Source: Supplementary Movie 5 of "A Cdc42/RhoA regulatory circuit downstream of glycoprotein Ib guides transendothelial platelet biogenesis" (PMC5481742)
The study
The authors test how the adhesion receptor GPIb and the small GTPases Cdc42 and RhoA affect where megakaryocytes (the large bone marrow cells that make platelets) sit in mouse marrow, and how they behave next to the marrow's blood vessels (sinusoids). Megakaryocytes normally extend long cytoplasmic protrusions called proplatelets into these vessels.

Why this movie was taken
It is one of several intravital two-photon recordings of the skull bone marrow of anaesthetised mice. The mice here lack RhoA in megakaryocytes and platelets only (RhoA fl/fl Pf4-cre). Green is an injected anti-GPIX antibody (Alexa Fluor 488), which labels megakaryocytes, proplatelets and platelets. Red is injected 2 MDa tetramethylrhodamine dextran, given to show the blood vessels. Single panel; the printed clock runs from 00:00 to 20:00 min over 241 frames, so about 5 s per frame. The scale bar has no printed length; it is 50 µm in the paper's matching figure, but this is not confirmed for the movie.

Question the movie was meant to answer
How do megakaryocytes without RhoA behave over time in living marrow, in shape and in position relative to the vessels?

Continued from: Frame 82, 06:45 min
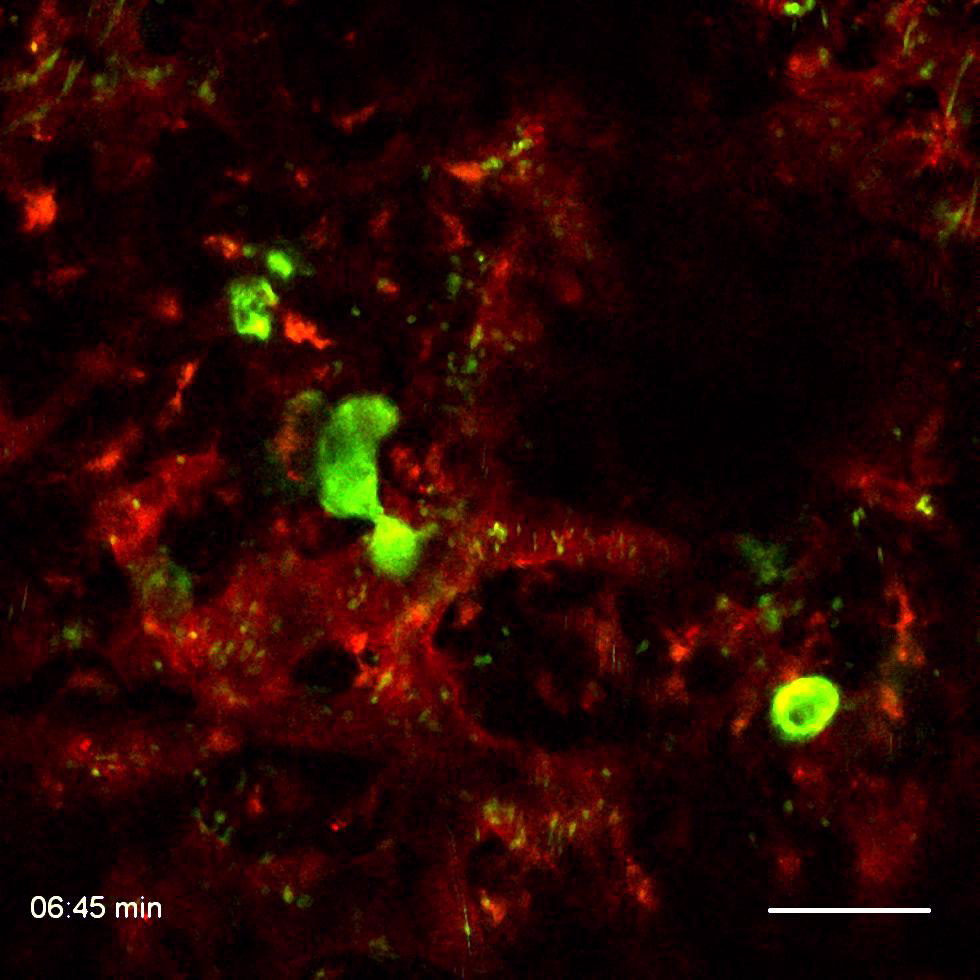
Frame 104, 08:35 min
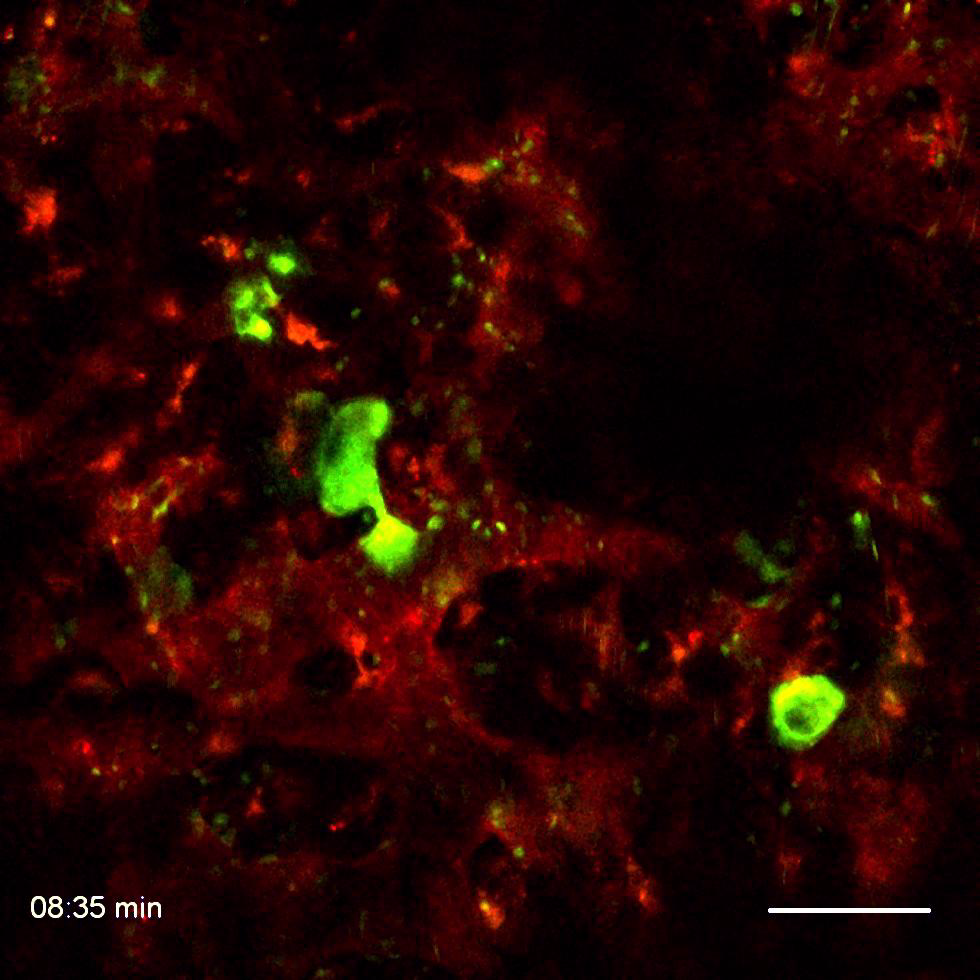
The intravascular ball stays parked at the sinusoid margin while the junction with its parent megakaryocyte remodels. The ball neither re-extends nor moves away. Instead, the edge of the cell body beside the junction draws back, mostly after 07:20, exposing a tapered neck about 10 µm long (if the bar is 50 µm), up from about 4 µm. Membrane tension or continuing cytoplasmic flow between body and ball could reshape the neck this way, but the separate rounded megakaryocyte and other GPIX-positive cells also change their internal detail, so a focal shift may contribute.

By 08:00 a small dark space with a faint GPIX rim appears beside the neck, perhaps a membrane loop or a gap around a neighbouring cell.

The side spike briefly seems longer at 07:20, then fades, and a platelet-sized body lies just off the ball at 08:35. It could be shed or simply passing. Streaks in the adjoining branch give way to compact platelets, suggesting slower flow, which could help keep the ball compact.

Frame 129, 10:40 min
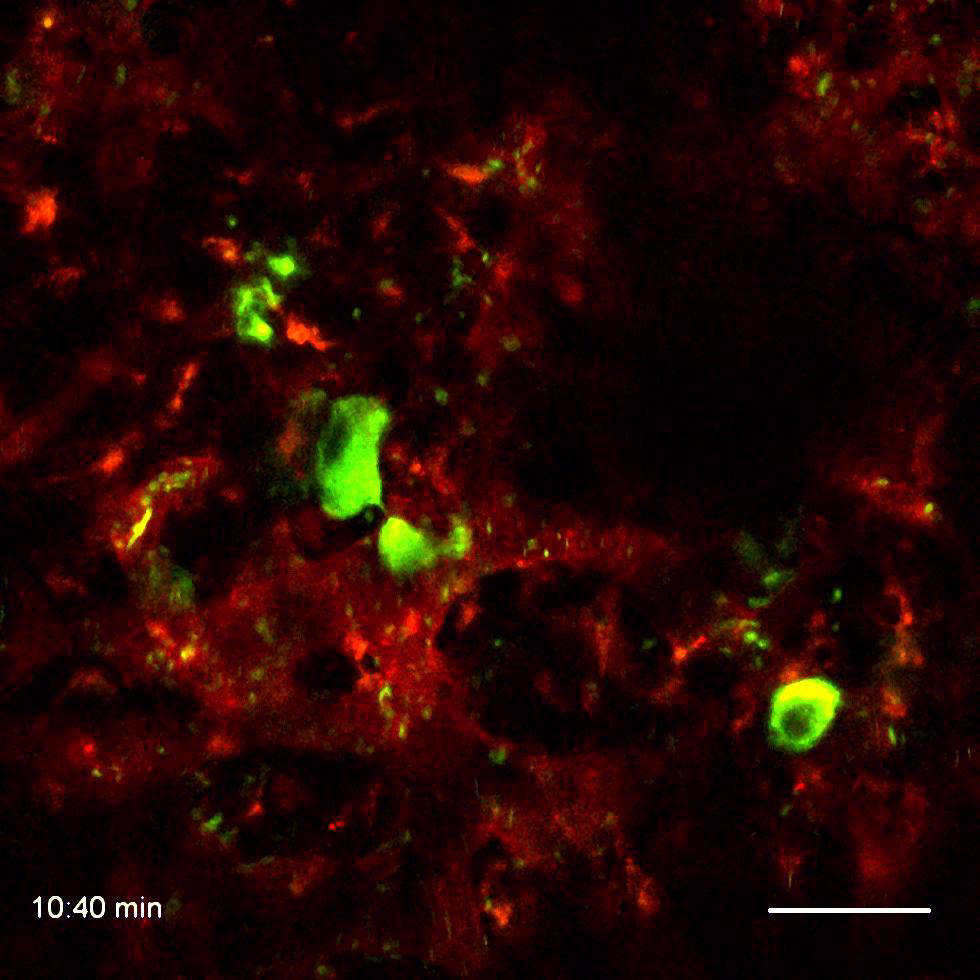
The neck to the parent megakaryocyte gives way while the intravascular ball begins to shift along the sinusoid. The neck's GPIX signal stays strong until about 09:15, then falls steadily, to less than half by 10:15 and to a faint trace by 10:40. The cell body keeps a tapered stump pointing at the ball, so the link has probably been drawn out until it is nearly or fully broken. A focal shift is possible, as the separate megakaryocyte now shows a clearer dim centre. The ball moves only about 4 µm (if the bar is 50 µm), mostly after 10:15 as the neck fails, while the cell body stays outside.

The ball seems to have a second hold on the wall. From about 09:10 its parent-facing side ends in a small GPIX-positive point at the vessel margin, and by 10:35 this point stays put beside the ball as the bulk shifts. It could be membrane stuck to the wall or an adherent platelet.

By 10:40 the ball appears to carry a dimmer lobe on a narrow waist. That lobe was already a separate GPIX-positive body in the lumen at 10:25 and 10:30, before the ball's far side tapered and met it. It is therefore probably a platelet cluster or loose fragment touching the ball, not cytoplasm drawn out of it. Release has not been shown.

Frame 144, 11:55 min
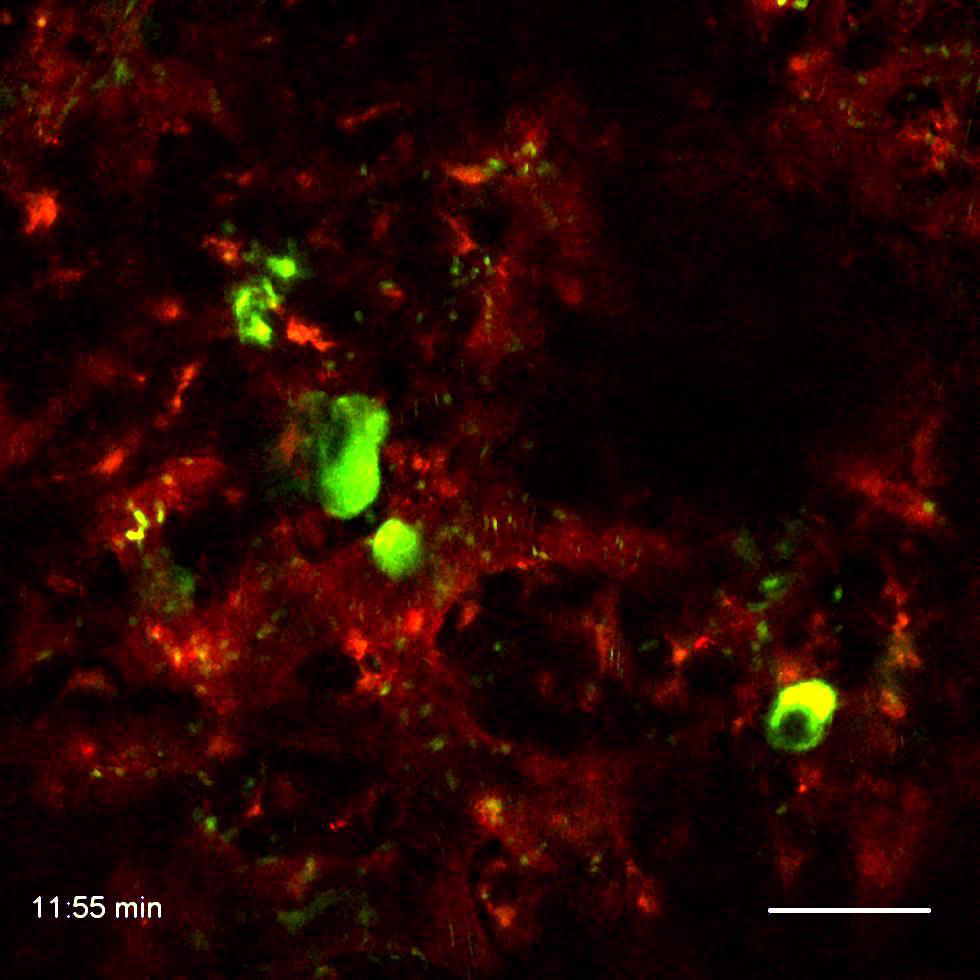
The neck is now lost and the parent cell's stump retracts, while the ball rounds up at the vessel margin. The last GPIX trace between them is gone by about 11:15. The pointed corner of the cell body facing the ball persists until about 11:25, then rounds off by 11:55. This order, thinning, loss of the link and then a relaxing stump, fits a neck that has broken, although a very thin thread or one outside the plane cannot be excluded.

The separate body that touched the ball parts from it by 10:45, moves about 5 µm away (if the bar is 50 µm), loosens and is gone from this place by about 11:10. The ball's section hardly changes as it leaves, so this is probably a platelet cluster moving on rather than a piece pinched off. The ball becomes smoother and rounder, about 15 µm across, as cortical tension would produce.

The ball settles 2 to 3 µm back toward the small GPIX-positive point at the vessel margin, which lies against it at 11:55. It holds its place while GPIX streaks show platelets moving nearby, so wall adhesion or a fine tether at that point probably retains it, unless it lies in sheltered flow.

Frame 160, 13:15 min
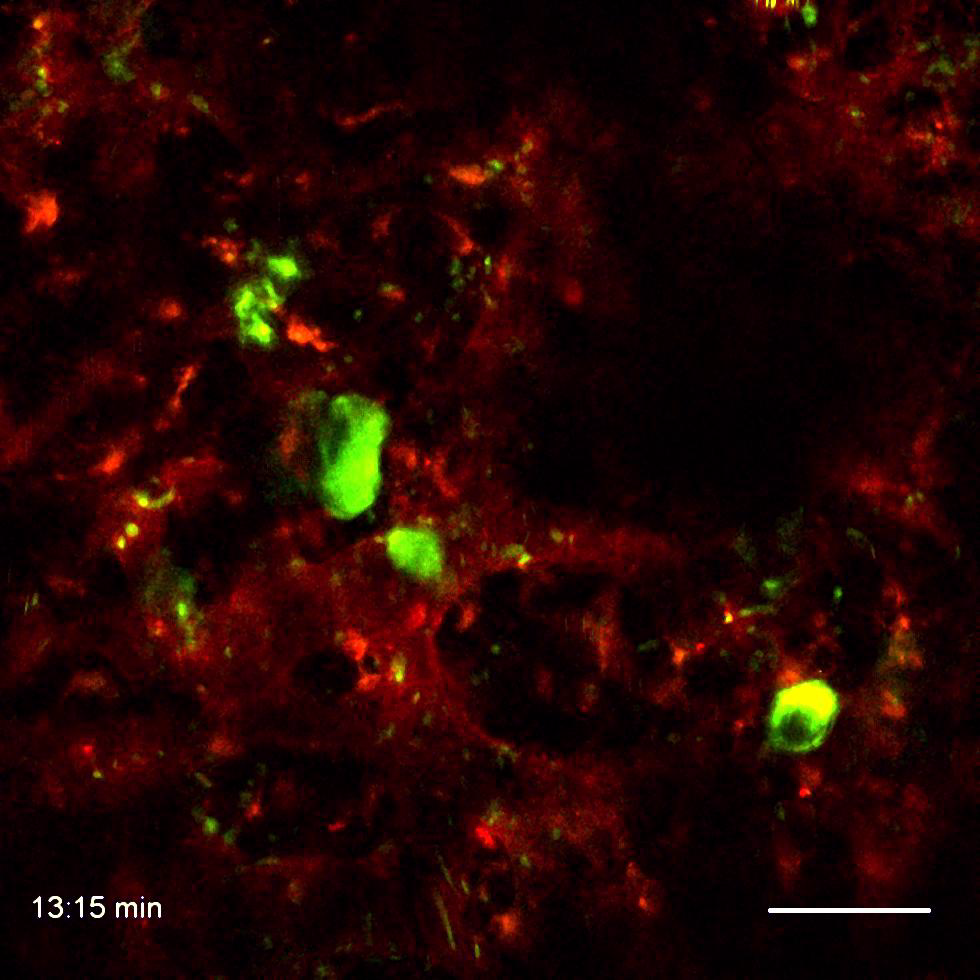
The ball is drifting along the sinusoid again and being drawn into a teardrop, probably because something at the vessel margin still holds it against flow. It moves about 6 µm away from the cell body (if the bar is 50 µm), mostly after 12:35 and at only about 0.1 µm per second. Its parent-facing side sharpens from 12:50 toward the small GPIX-positive point already present at the vessel margin, which keeps its place as the bulk moves on. A freely floating fragment would travel as fast as nearby platelets, so wall adhesion or a thin membrane tether at that point is likely, although a platelet lodged there could also mark it.

No neck to the megakaryocyte is visible, and its body stays outside the vessel. The body looks fuller, but the separate megakaryocyte's dim centre also fills in, so focus may have shifted.

Discrete platelets near the ball and changing GPIX streaks elsewhere suggest uneven flow. I see no release.

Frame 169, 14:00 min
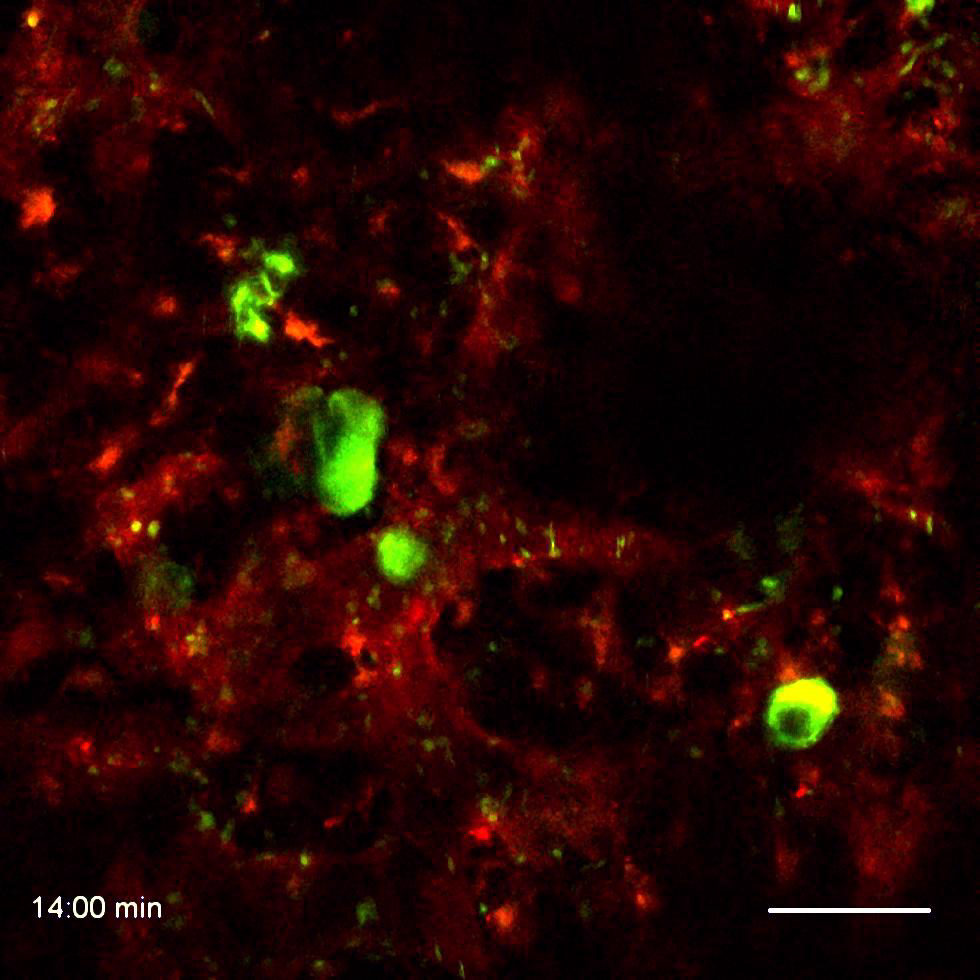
The ball's drift reverses: it is pulled into a clearer teardrop, then draws back and rounds up, which fits an elastic hold at the vessel margin. From 13:30 to 13:45 the ball reaches back to the wall-fixed, GPIX-positive point on its parent-facing side, making the teardrop about 20 µm long (if the bar is 50 µm). The far side then retracts about 4 to 5 µm toward that point, nearly all by 13:55 while the point is still joined to the ball. By 14:00 the ball is a sphere about 15 µm across and the point is only faint.

Cortical tension or a stretched tether probably drives the recoil once drag eases, but platelets in the branch give no consistent sign that flow slows: compact bodies crowd the lumen at 13:40 to 13:50, and streaks appear there at 13:55. A tether snapping in flow should instead have released the ball downstream. The marrow shifts by about 1 µm at 14:00 and the ball dims, so a focal change probably explains the fading of the point.

The megakaryocyte stays outside the vessel, moving only with the tissue. No neck bridges the gap, and I see no fragment leave.

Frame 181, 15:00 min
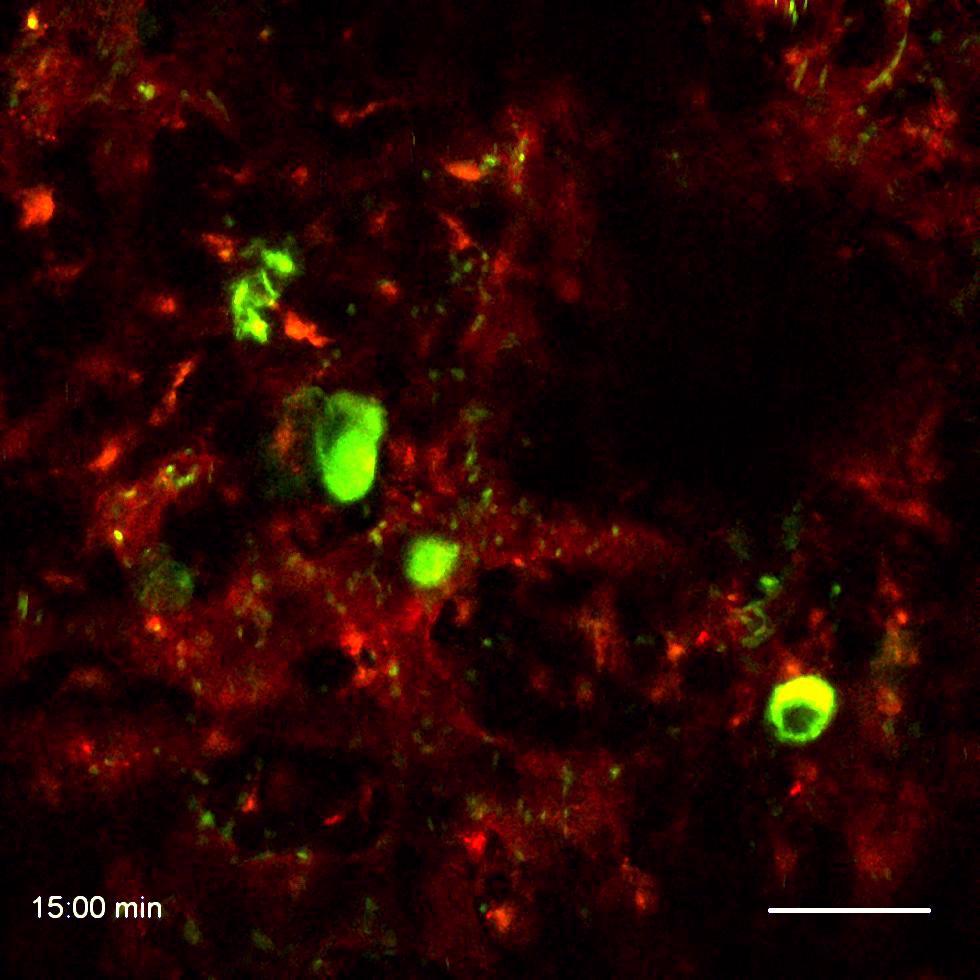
The ball pulls away from its hold at the vessel margin and slips about 10 µm farther along the sinusoid (if the bar is 50 µm), then stops again without being freed into the flow. Most of the movement falls between 14:10 and 14:40, at up to about 0.4 µm per second. At 14:15 to 14:25 a faint corner and strand still lead back toward the wall-fixed GPIX-positive point. By 14:30 the ball is round and clear of it, while the point stays at the margin, where a few platelets gather briefly at about 14:40. A tether or adhesion giving way there fits this best, and the point left behind may be a membrane remnant or an adherent platelet.

From 14:40 the ball stalls near the vessel fork and grows a blunt corner facing the branch that held the long shaft at the start of the movie, away from the megakaryocyte. Flow into that branch may be drawing it out, or the wall or an adherent platelet may shape it. Something else, perhaps a new wall contact, must be slowing the ball here, because platelets in the branch keep moving with no clear change.

The megakaryocyte stays outside the sinusoid. Its near end recedes about 4 µm, perhaps rounding after neck loss, although its altered internal detail suggests a focal shift. No neck is visible, but the ball's separation remains probable rather than proven.

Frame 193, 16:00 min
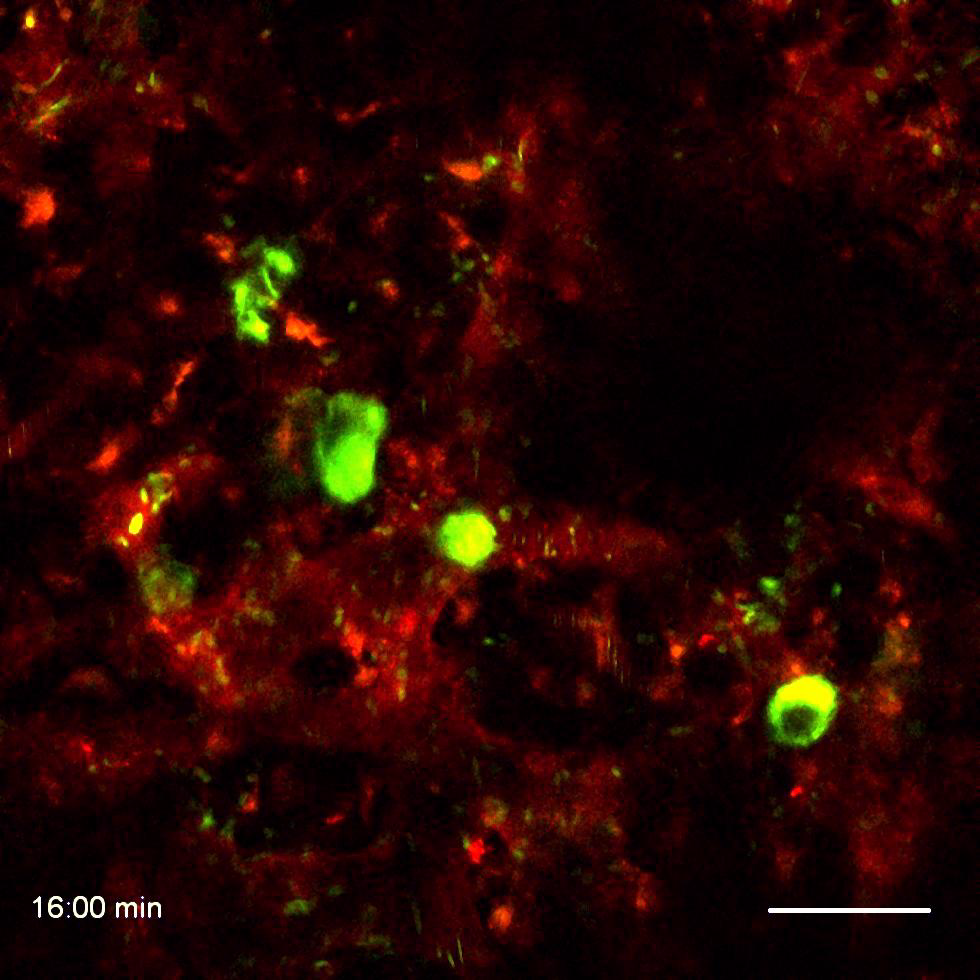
The ball starts moving again and is drawn from the fork into the mouth of the branch where the long shaft lay at the start, so its blunt corner at 15:00 probably did point along a pull from flow. That it follows the path of the shaft suggests blood drains this way. The ball barely moves until about 15:20, then advances at roughly 0.3 µm per second, covering about 13 µm by 16:00 (if the bar is 50 µm). Platelets moving in the branch change position completely between frames and are clearly faster, so wall drag or a fine tether probably brakes the ball, as would a tight fit: at about 18 µm across, it nearly spans the branch in this plane.

The corner rounds off and no stretched tail or neck trails toward the megakaryocyte, which stays outside the sinusoid. The small GPIX-positive point at the vessel margin stays behind as the ball leaves. This strengthens separation without proving it. Unlike the separate megakaryocyte, the ball shows no dim centre, so it is probably a large piece of anucleate cytoplasm with the volume of hundreds of platelets. Its larger, brighter profile than at 15:00 is probably a focal effect.

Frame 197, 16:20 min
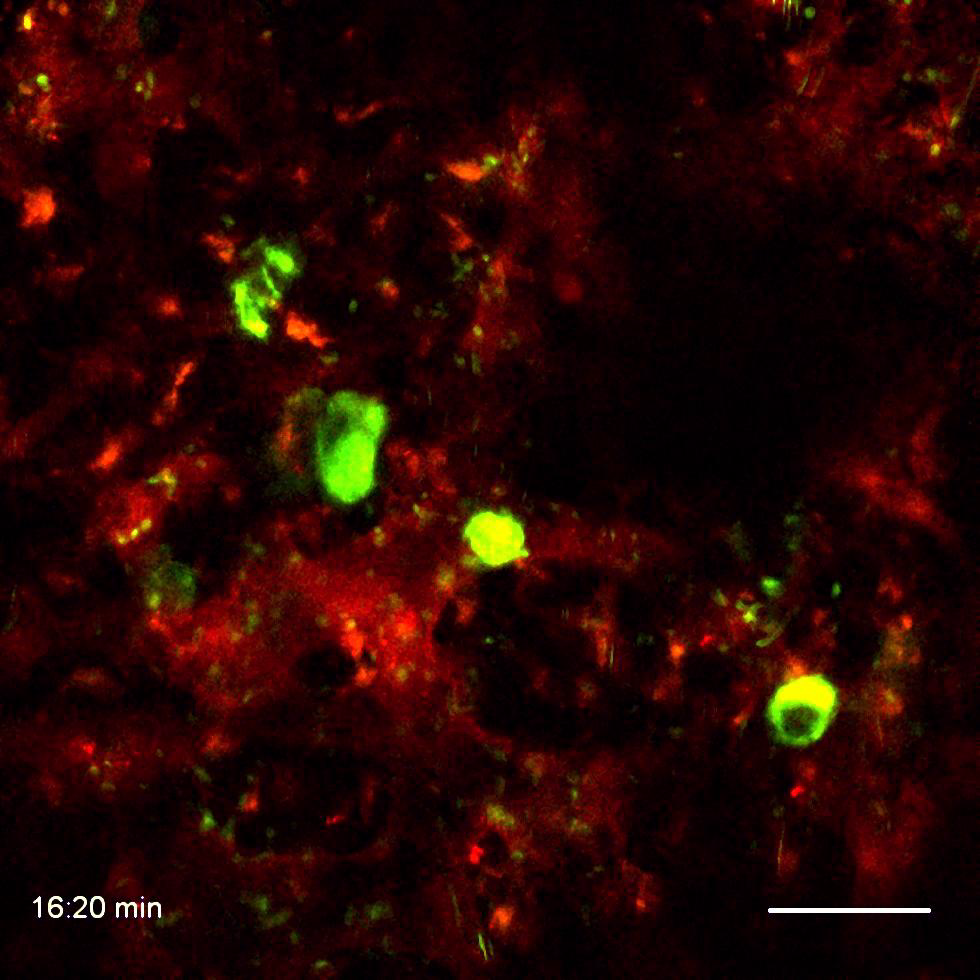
The ball is pushing into the branch and deforming as it goes, so it is probably squeezing along the vessel wall rather than tumbling freely. It advances about 8 µm (if the bar is 50 µm) at a fairly steady 0.4 to 0.5 µm per second, slowing only in the last few seconds. Its round outline turns blocky by 16:10. By 16:20 a small GPIX-positive point juts from its leading side at the branch wall, which could be a fine protrusion drawn out by contact or flow, or a platelet caught there. The separate megakaryocyte keeps its ring shape, so a focal shift alone is unlikely to explain this.

The platelet streaks just ahead of the ball at 16:00 are fewer by 16:10, but some GPIX-positive bodies are still there and streaks show again at 16:20. Similar quiet spells occurred earlier with no ball in the branch. It may be partly plugging the branch, with pressure behind it driving the advance, but the platelets do not establish this. No tail or neck trails toward the megakaryocyte, which stays put outside the sinusoid. This further favours detachment of the ball as one large piece.

